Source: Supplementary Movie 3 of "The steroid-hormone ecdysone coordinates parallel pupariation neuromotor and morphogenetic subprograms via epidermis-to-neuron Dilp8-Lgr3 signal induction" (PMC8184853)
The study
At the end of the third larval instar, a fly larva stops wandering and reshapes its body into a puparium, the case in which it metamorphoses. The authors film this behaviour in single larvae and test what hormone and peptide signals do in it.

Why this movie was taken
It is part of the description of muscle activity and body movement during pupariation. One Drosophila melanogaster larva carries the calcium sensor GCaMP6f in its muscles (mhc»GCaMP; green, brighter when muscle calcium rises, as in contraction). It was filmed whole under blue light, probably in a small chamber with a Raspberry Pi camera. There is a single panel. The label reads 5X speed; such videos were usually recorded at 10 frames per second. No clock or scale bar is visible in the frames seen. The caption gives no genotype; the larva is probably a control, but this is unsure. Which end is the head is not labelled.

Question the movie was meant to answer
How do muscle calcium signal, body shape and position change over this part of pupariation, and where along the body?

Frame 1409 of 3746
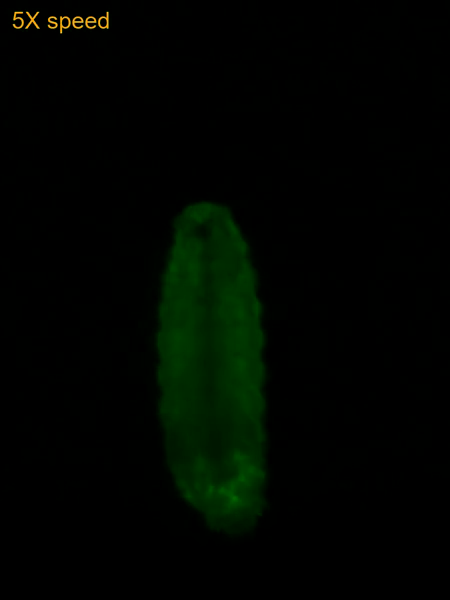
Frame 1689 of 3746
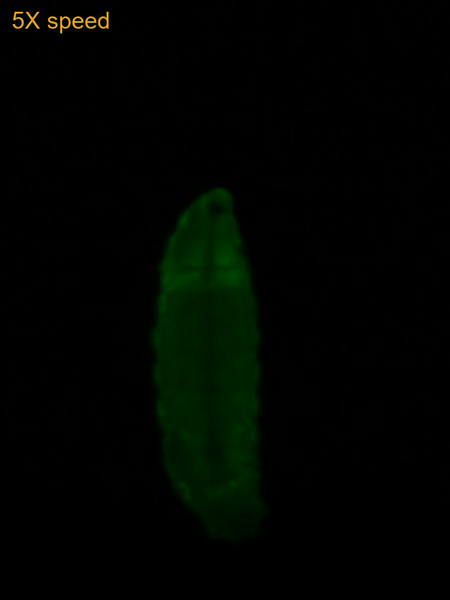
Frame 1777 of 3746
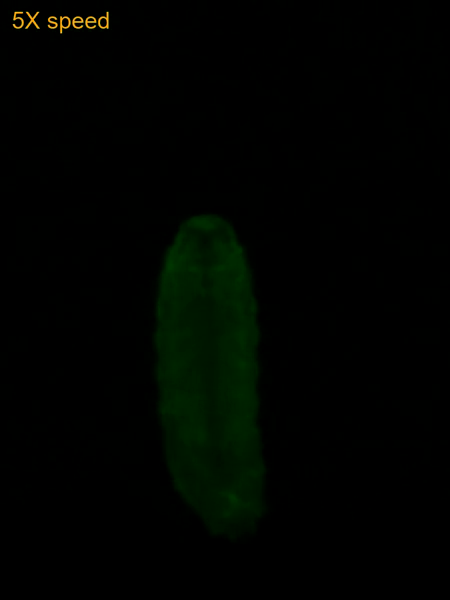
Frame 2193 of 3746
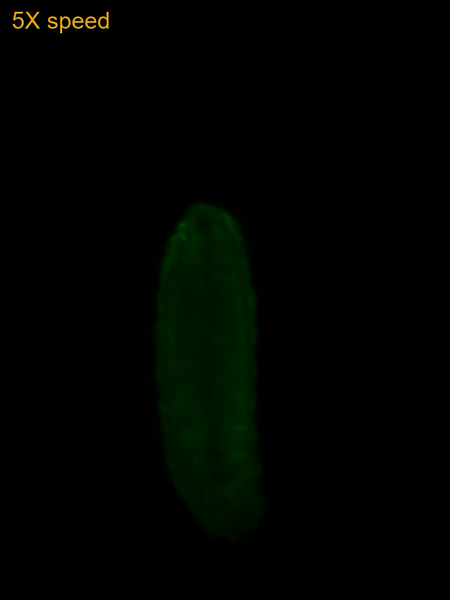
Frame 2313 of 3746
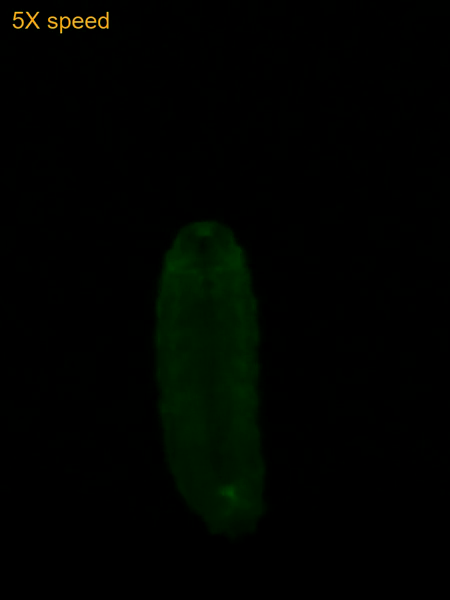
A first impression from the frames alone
Resting body shortens in small, partly reversible steps, and GSB then undoes most of it. Seen: each long bout retracts the head and each retraction reverses, but not fully. The quiet body is slightly shorter after successive bouts, and by about 3200-3317 it is about 8% shorter than after the first long bout. Re-extension also falls from the third bout on. After GSB the resting body is about 7% longer again. Established: pupariation ends in a fixed, shortened barrel. A gain that is largely lost at GSB does not fit simple progressive fixation. Inference: the early shortening may be a reversible posture (retractor tone, folded front cuticle, low fluid pressure) that primes the front for glue expulsion, with the cuticle still elastic. Alternatives are GSB pressure unfolding a tucked head, or the larva tilting out of the image plane.

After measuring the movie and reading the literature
Larva shortens stepwise, then lengthens again after glue-spreading
In the two filmed larvae that could be measured, the resting body shortens step by step between bouts of contraction before glue-spreading, and is 4-7% longer again straight after it, at least partly because the tucked-in front end comes back out.

Before a fly larva fixes itself as a puparium, it contracts its whole body several times (pre-GSB), expels and spreads glue (GSB), and then contracts rhythmically for most of an hour. The first reader saw the resting body shorten in small steps and lengthen after GSB. The pixels bear this out. In quiet frames the midline falls from 338 px after the first long bout through 331, 325, 323, 319 and 315 to 310 px, with one return to 329 px when the head tip comes out at 2906-2983. After GSB it is 333 px. Brightness is matched and two thresholds agree. Re-extension weakens mainly after the fourth and fifth long bouts, later than the reader stated.

The course repeats in the one other movie that could test it, so in 2 of 2 larvae. In Movie 7 rests go from 306 to 279 px before GSB and 290-293 px straight after, about half regained. No mutant movie was tested.

Tilt alone is a poor explanation: width rises as length falls and falls again afterwards. But there is no side view, only one short rest follows GSB, and the larva curved during it.

Where the length changes is unsettled. The front is visibly out as a collar after GSB. The transverse band gives band-to-tail distances of about 280, 252 and 267 px, which would put the loss in the trunk; the first lateral scallop puts most of the loss and regain in the head. Mid-trunk spans and a stretch fit show some trunk regain, with errors of a few per cent. I therefore claim a regain of the whole body, and only possibly of the trunk.

The source paper explains most of this. Contractions reduce aspect ratio, anterior retraction becomes complete late in pre-GSB, the anterior segments are not extruded again until GSB, and shape stops changing only by the end of post-GSB. It plots the fall (Fig. 4c; Supplementary Figs. 4i and 8c). None of these three control traces shows an obvious large rebound, which speaks against a general, lasting regain. Supplementary Figs. 5 and 6 were not opened. PMC5226733 measured endpoints only.

The first reader's reversible posture in pliable cuticle fits, but elasticity, tone, folding, pressure and priming of glue expulsion are all untested. Most of the finding is what the authors describe. What is left is a measured regain of resting length, and a possible trunk share that needs marked cuticle and a side view.

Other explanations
1. Head extrusion alone explains the regain (about 15%). For: visible collar; the first scallop puts about 17 of 22 px in the head. Against: band-to-tail, both mid-trunk spans and the stretch fit all show some trunk regain, but landmark identity through GSB is not certain.
2. Tilt or bending out of plane (about 10%). For: single view; ventral tetanus arches the front; the body shifts and curves. Against: 8.5% needs about 24 degrees of tilt; tilt alone would not widen the body; steps follow bouts. It could still cause part of the post-GSB difference.
3. Brightness-dependent segmentation or drift (about 3%). Against: equal brightness, two thresholds agree.
4. Loss of already fixed, hardened cuticle (about 2%). Against: hardening comes later.
Within the best explanation, residual muscle tone and a set in the cuticle cannot be told apart; low GCaMP argues only against strong contraction.

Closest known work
PMC8184853 (source, opened): nearest. Same: AR traces, anterior retraction, re-extrusion at GSB, late end of shape change. Differs: no rest-by-rest length and no stated regain. What is left as new is the measured regain and the possible trunk share of it.
PMC5226733 (opened, passages read): 34% shortening and 22% widening from larva to puparium, cuticle contractility through Obst-E, retraction of anterior segments; endpoints only.
PMC4640092 and PMC11059401: seen in search only, not opened.
Five searches gave no paper on a reversal of resting length at GSB. The classic fly physiology is largely outside this collection, so absence is weak evidence.

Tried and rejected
Whole-body length alone does not separate head from trunk. Lateral scallops: some crests vanish after GSB, so identity is unsure, and they disagree with the transverse band about where the loss lies. Kymographs are readable to about frame 3450 and broken during the waves. Stretch fit: correlation 0.94-0.97 in the quiet phase, 0.90-0.91 across GSB, consistent only to about 3%. Movie 8 length after GSB (263 rising to about 280 px) not used, because the tail edge shifts with the mask. Movie 7 after about frame 1440 not used, because of a suspected splice.

